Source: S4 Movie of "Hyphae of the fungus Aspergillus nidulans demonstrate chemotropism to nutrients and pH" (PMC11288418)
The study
The authors grow hyphae of the fungus Aspergillus nidulans in a Y-shaped microfluidic device in which two media flow side by side without mixing, and film growth to ask how hyphae respond to carbon sources, nitrogen sources and pH.

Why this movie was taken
It tests nitrate as a nitrogen source. The upper layer (label + NaNO₃) contains 70 mM sodium nitrate; the lower layer (label − N) has no nitrogen source. The pH of both layers was adjusted to exclude pH effects. The strain is not named in the caption; the text implies wild type. Spores are loaded at an inlet and held at the 5-µm-wide channels (left); hyphae grow from there towards the outlet (right) in a channel 100 µm wide. Transmitted-light images, no fluorescent marker; several fields are tiled side by side. The border between the layers is not drawn. One frame per hour, printed clock 0 to 9 h; hyphae are already present at clock zero. 30°C. Scale bar 100 µm.

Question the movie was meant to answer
How do hyphae grow and orient when they can extend into either a nitrate-containing or a nitrogen-free layer?

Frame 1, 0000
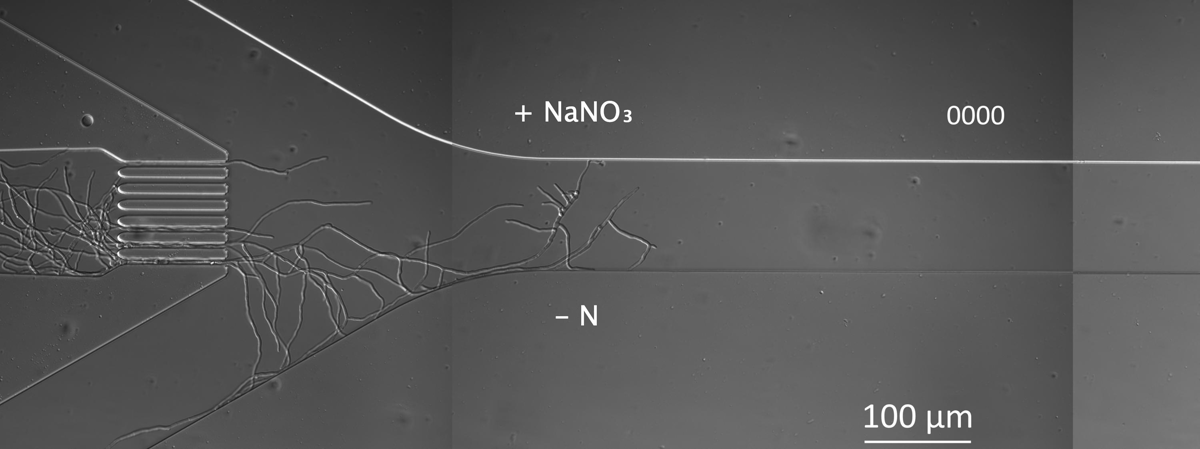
The system is a young mycelium of *Aspergillus nidulans*, built from tubular cells that extend only at their tips. In filamentous fungi generally, motors carry secretory vesicles along microtubules and actin to the apex, where they deliver membrane and wall-building enzymes; new tips arise by branching. From other work, nitrate enters through the transporters NrtA and NrtB, and nitrate and nitrite reductases convert it to ammonium for amino acid synthesis, under the regulators AreA and NirA. The experiment asks whether tips steer towards nitrate, or whether nitrate instead changes how much they grow and branch wherever they happen to reach it. With pH adjusted, an effect of pH should not confuse the answer.

At clock zero the colony has already left the narrow channels, mostly through the lower ones, and forms a network on the nitrogen-free side, with hyphae following the lower wall. Only a few sparsely branched hyphae extend nearer the nitrate side. This bias need not be a preference, since the mycelium behind the channels is also densest low down. Farther along, leading hyphae cross the main channel towards the nitrate side, and one bears a cluster of short branches there. That could reflect local nitrogen supply, but one frame cannot show direction or rate of growth, and the layer border is undrawn.

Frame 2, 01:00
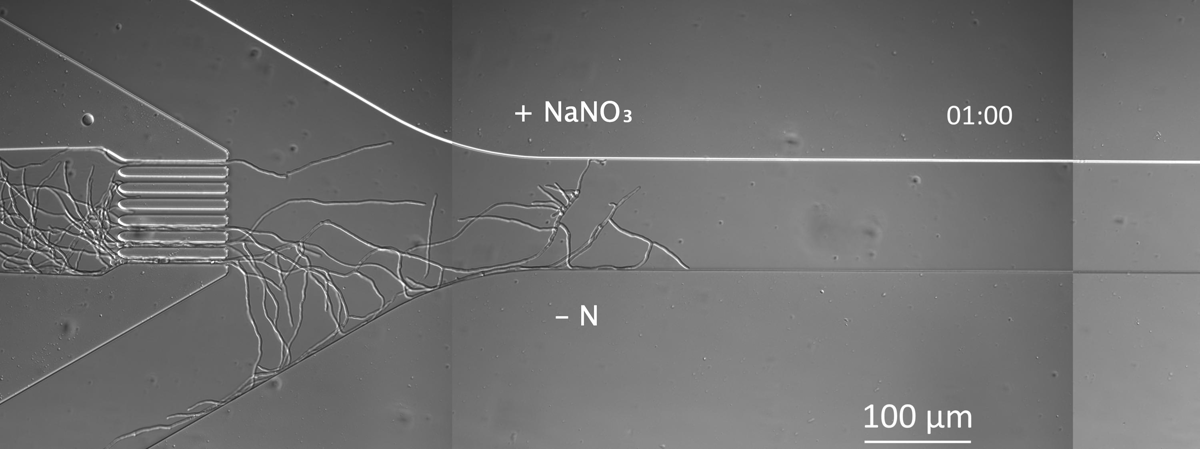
The mycelium grows in both layers, and its tips show no shared turn towards nitrate. On the nitrate side, the hypha from the uppermost channel adds about 60 µm, roughly 1 µm per minute. Another, nearer mid-channel, adds about 50 µm while holding its course. A third tip, rising from the lower network, gains about 30 µm towards nitrate, but the foremost hypha extends a similar distance the opposite way, down to the nitrogen-free wall. One tip near the branch cluster grows back towards the inlet, so tips are not simply carried along with the flow.

The short branches already on the nitrate side lengthen by 10 µm at most, though a few new ones sprout in the cluster and on the neighbouring hypha, so nitrate has not clearly boosted them yet. Growth on the nitrogen-free side, including extra hyphae along its inlet wall, probably draws on stored nitrogen or nitrogen moved through the connected mycelium; the frames cannot distinguish these. For now, tip direction seems to depend more on each hypha's existing course and walls than on nitrate.

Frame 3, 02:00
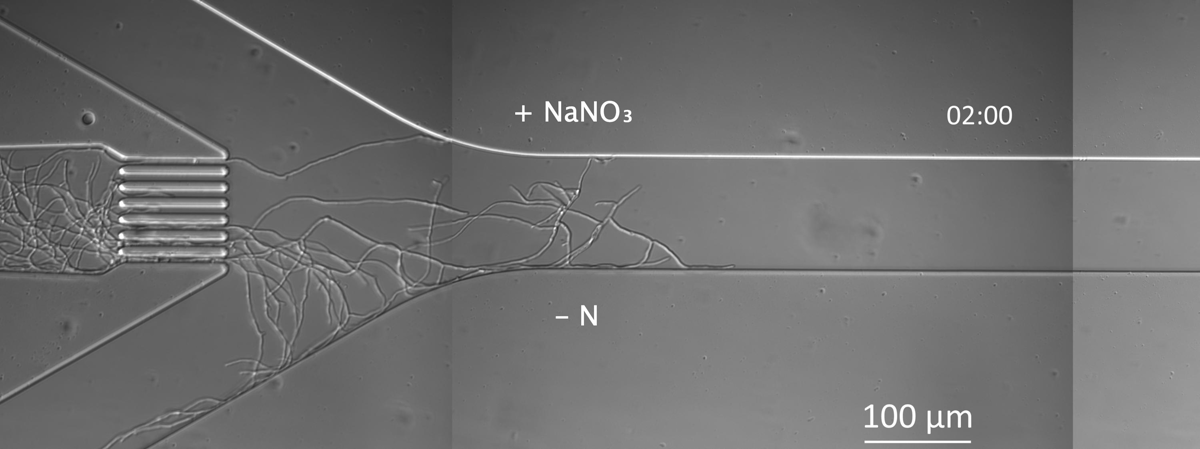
The hyphae keep extending in both layers, and where they meet a wall they appear to follow it rather than search for nitrate. The foremost hypha, which had just reached the nitrogen-free wall, now runs along it for about 45 µm, away from nitrate. On the nitrate side, the hypha from the uppermost channel grows about 50 µm and reaches the nitrate-side wall, and the mid-channel hypha gains about 45 µm while dipping slightly away from nitrate. Similar rates in both layers suggest that these tips are not yet limited by local nitrogen, probably because the connected mycelium supplies them. The tip rising from the lower network towards nitrate behaves differently: it advances only about 10 µm and splits into two short arms.

Branches in the cluster nearer the nitrate side now lengthen by roughly 20–30 µm, mostly back towards the inlet, and the stub on the neighbouring hypha grows into a side branch. This may be an early response to nitrate, but new short tips also form beside the nitrogen-free inlet wall. Behind the channels the mycelium thickens, and tips advance into the previously empty upper-middle channels, which could even out the low starting bias.

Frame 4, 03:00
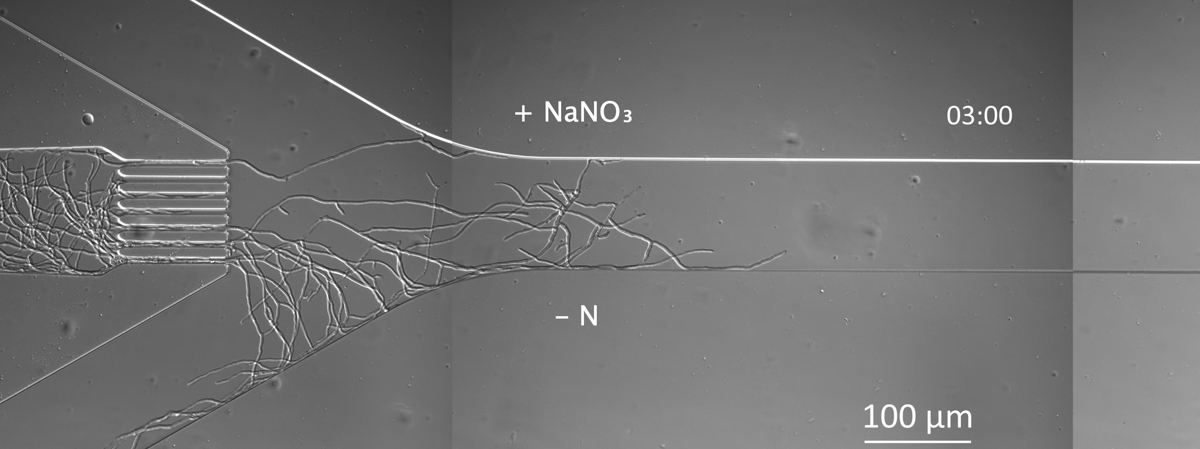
The mycelium now adds branching to steady tip extension, most clearly in the cluster nearer the nitrate side, where several side branches lengthen in different directions. This fits nitrate supporting growth where hyphae already lie, but new tips also sprout in the lower network, so the effect is not exclusive. The previous hour was out of focus, which may exaggerate the change.

Tips still show no shared turn. The foremost hypha adds about 50 µm and leaves the nitrogen-free wall towards mid-channel, so contact with a wall does not fix a tip's course. The mid-channel hypha runs on along the channel for about 55 µm and sprouts two branches, both pointing away from nitrate. A neighbour grows about 40 µm back towards the inlet, and the forked tip gains little more than 10 µm towards nitrate in its longer arm. Extension is as fast along or away from nitrate as anywhere else.

At the nitrate-side wall, the uppermost hypha bows away from the surface, returns and follows it, while a new branch from its bend grows back along the wall. The hypha probably buckled as its tip pushed against the wall, which is contact rather than nutrient sensing.

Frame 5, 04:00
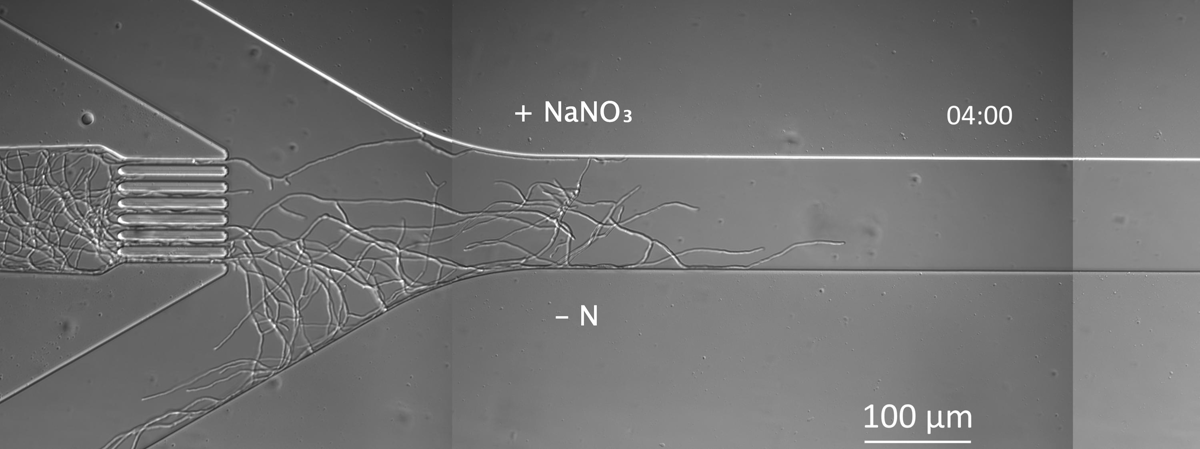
The mycelium keeps adding tips in both layers, and the new ones still do not steer towards nitrate. On the nitrate side, the uppermost hypha sprouts two short branches from its older stretch near the channel mouth, both pointing away from the nitrate wall, and the mid-channel hypha's two side branches lengthen in the same general direction. Its own tip also bends down towards the nitrogen-free side as it passes the cluster. The wall-following branch grows about 45 µm back along the wall into the nitrate inlet, so it advances against the flow.

Leading tips extend 50–65 µm in either layer, the uppermost hypha along the nitrate wall slightly faster than the foremost hypha. The foremost hypha, which had been angling towards nitrate, levels out along the channel, while the forked tip nearer nitrate has stalled. Similar rates suggest that stored or shared nitrogen still sustains tips without nitrate.

The nitrogen-free network also fills in, with its hyphae growing up to about 45–50 µm towards their inlet. This weakens my reading of the cluster's branching as a nitrate response. A new hypha leaves an upper channel, so hyphae are beginning to enter the nitrate side by a second route.

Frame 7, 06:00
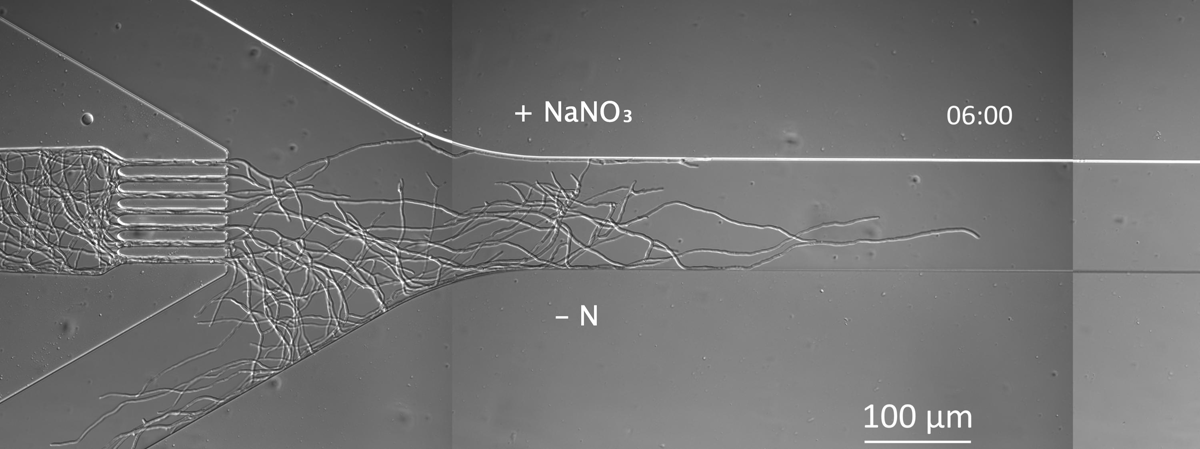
The mycelium is now invading the nitrate side from its own source, as hyphae emerge in number from the upper-middle channels, where at 04:00 most were still inside. This evens out the low starting bias, which therefore probably reflected, at least partly, where the mycelium was densest rather than a preference. It could still include growth supported by nitrate diffusing into those channels.

Several hyphae near mid-channel now bend away from nitrate. The mid-channel hypha crosses to the nitrogen-free wall, and a leading hypha that had risen just past mid-channel turns back down. The uppermost hypha's two side branches lengthen by about 30–45 µm in two hours, also away from the nitrate wall. Other branches nearby point towards nitrate, so the turn is not universal.

The foremost hypha stays near mid-channel and adds about 125 µm, and the uppermost hypha, following the nitrate wall, adds about the same as it overtakes an older tip stuck there. Tips in the nitrogen-free inlet add about 80 µm, and the branch on the nitrate inlet wall about 100 µm. Leading hyphae thus extend equally fast in both layers, while side branches bathed in nitrate are slow. Rank as a leading hypha or branch, and vesicle supply, probably matter more here than local nitrogen.

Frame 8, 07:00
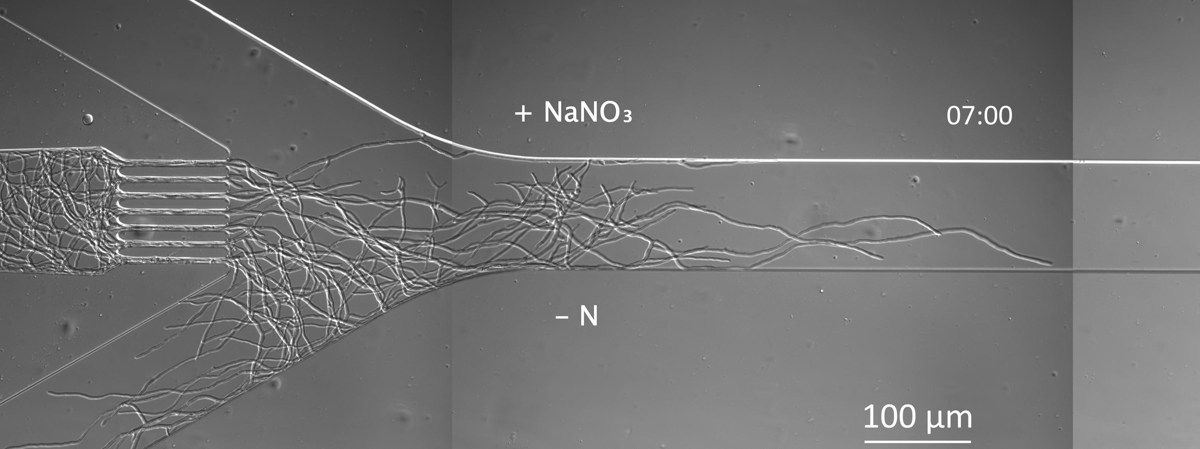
The mycelium keeps pushing new hyphae out of its upper channels, but even these do not steer towards nitrate. At the uppermost channel several hyphae now lie side by side; one tip extends along the older hypha by probably 40 µm or more, while another ends just outside the mouth. Which of them is the short tip seen an hour before cannot be told. Hyphae from the next channels also slope towards mid-channel, so the body of the nitrate inlet stays almost empty; only the wall-hugging branch has advanced up it, by now some 200 µm. Flow from that inlet might bend the others, but lower hyphae advance upstream into the nitrogen-free inlet, one by about 50 µm.

The foremost hypha adds about 70 µm and nearly reaches the nitrogen-free wall. Its companion nearer nitrate adds about 60 µm and curves the same way, and a third tip beside them also heads towards that wall. The companion turns where it meets mid-channel and the foremost hypha slightly before, which would fit weak avoidance of nitrate if the layers meet there. The uppermost hypha nevertheless gains about 65 µm along the nitrate wall, so nitrate does not slow a leading tip, and equally fast growth away from it supports supply through the connected mycelium.

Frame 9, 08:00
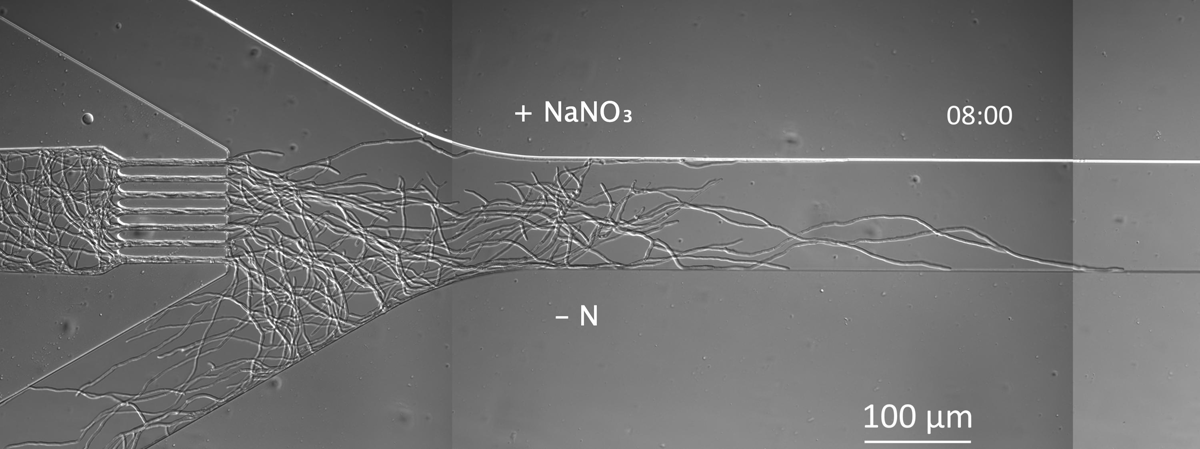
The mycelium is now delivering many new tips to the nitrate side through its upper channels, so access through them is less of a limit, yet nitrate still does not set their course. One hypha leaves the uppermost channel and extends about 50 µm across the mouth of the nitrate inlet, but it curves back downstream. A tip that lay along the older hypha there last hour adds 50–60 µm, arching towards nitrate and then away. Others from neighbouring channels run side by side towards mid-channel. Flow or contact between hyphae could align them.

The foremost hypha reaches the nitrogen-free wall and follows it, adding about 65 µm, and its companion adds about 60 µm on a similar course. The third leading hypha and the one that runs low beside the wall touch that wall too, so four hyphae now converge on it. Along the opposite wall, in nitrate, the uppermost hypha extends just as fast, by about 65 µm. Yet another nitrate-side tip barely advances, and a leading tip in the cluster gains only 25–30 µm while turning towards nitrate. Local nitrogen therefore still fails to predict elongation. The branch cluster keeps filling in, which is compatible with nitrate feeding growth in place, but the nitrogen-free network is thickening too.

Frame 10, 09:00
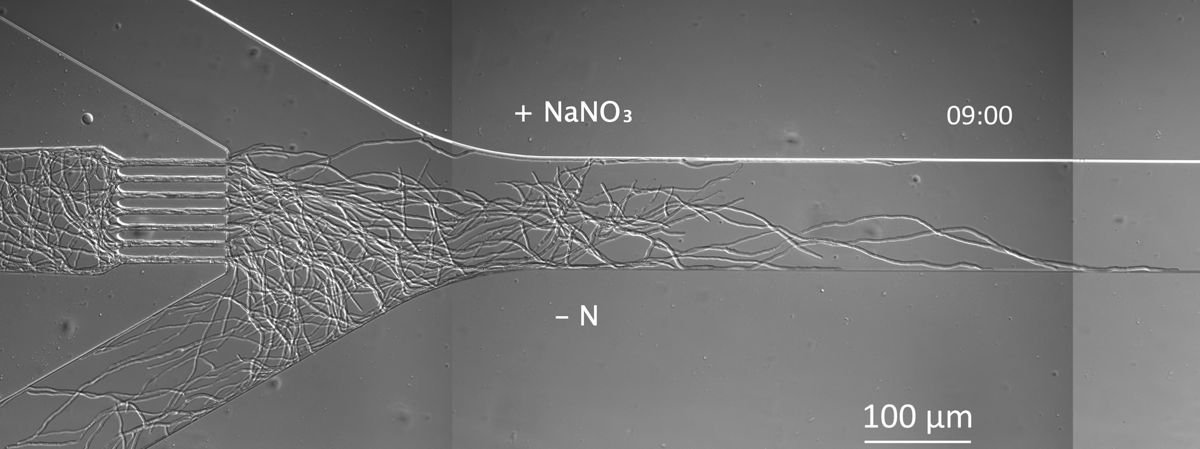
The mycelium ends the movie with its upper-channel hyphae filling in the nitrate side, still without general steering towards nitrate. Two new hyphae lie beside the one across the nitrate inlet mouth, which adds about 40 µm downstream rather than turning into the inlet. The tip that arched towards nitrate gains about 70 µm, bending back towards mid-channel, and a neighbour that had almost stopped seems to resume and arch away in the same manner. Branches that do point at nitrate mostly add little: one about 20 µm, another under 10, and the forked one stalls. Beyond the cluster, however, one tip climbs about 25 µm towards the nitrate wall and another probably gains about 65 µm on a rising course.

The foremost hypha follows the nitrogen-free wall for about 50 µm more, with its companion now on the same wall, while the uppermost hypha keeps pace along the nitrate wall and hyphae continue to colonise the nitrogen-free inlet upstream. Stored or shared nitrogen probably still sustains growth without nitrate.

The nitrate-side cluster stays bushy, whereas the leading hyphae trail long stretches with few branches. Nitrate feeding branching in place could explain this, but the leading segments are also younger, and the nitrogen-free half beside the cluster is at least as densely covered. Nine hours thus argue against attraction by nitrate, with repeated turns away from it, but leave its effect on branching unresolved.

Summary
*Aspergillus nidulans* grows as connected tubes that extend at their tips and multiply them by branching. From other work, nitrate is imported by NrtA and NrtB and reduced to ammonium for amino acid synthesis; none of this is visible here. At clock zero the mycelium had left mainly through the lower channels and was already denser on the nitrogen-free side. From 01:00 to 04:00 tips extended in both layers, often by 40–60 µm per hour, and branching increased clearly from about 03:00. Hyphae emerged in number from the upper channels by 06:00–07:00, so the low starting bias partly reflected where the mycelium could get out. They sloped mostly along or away from the nitrate layer. From 04:00 one leading hypha followed the nitrate wall at 55–70 µm per hour, and the foremost hypha, about 500 µm in all and ending on the nitrogen-free wall, kept a similar pace. By 09:00 hyphae filled the junction and had colonised the nitrogen-free inlet. Stored or shared nitrogen probably sustained growth away from nitrate.

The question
Hyphae grow into both layers, equally fast at their leading tips, and I see no general turning towards nitrate. Instead, several tips that reached or neared mid-channel bent back: the mid-channel hypha and a third leader from 04:00 to 06:00, and the foremost hypha and its companion by 07:00. By 09:00 hyphae covered about three times more of the nitrogen-free half than of the nitrate half beyond the cluster. Geometry or flow alone does not force this: in the companion movies with glucose or the lower pH in the upper layer, hyphae fill that layer and its inlet, and with ammonium there, tips bend back in much the same way. The movie therefore argues against attraction and leans towards weak avoidance of nitrate. It is not strict, since hyphae also follow the nitrate wall and some tips rise towards it. The low start, the undrawn border, a single device and the lack of a swapped-layer or sodium-matched control limit the conclusion, and nitrate's effect on branching stays unresolved.

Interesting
1. Hyphae colonise the nitrogen-free inlet upstream, but only one branch, hugging the wall, grows some 200 µm up the nitrate inlet, even after the upper channels fill (07:00–09:00). This could be the starting bias, nitrate avoidance, or exploratory growth under starvation. The asymmetry is clear, its cause uncertain. Swap the layers, and run nitrate against an osmotically matched sodium salt.

2. Leading hyphae extend at nearly the same rate along the nitrate wall and the nitrogen-free wall. Nitrogen may reach the tip through the mycelium, or come from reserves. I am fairly confident of the rates, not the source. Supply ¹⁵N-nitrate to one layer and image the tips by NanoSIMS, or sever the leading hypha with a laser.

3. The cluster nearer nitrate becomes bushy, while the leading hyphae keep long, sparsely branched stretches (09:00). Nitrate may promote local branching, or the leaders' segments may simply be younger; the nitrogen-free half beside the cluster is just as densely covered. Confidence is low. Compare branches per length in segments of equal age, in wild type and a nitrate reductase (*niaD*) mutant.

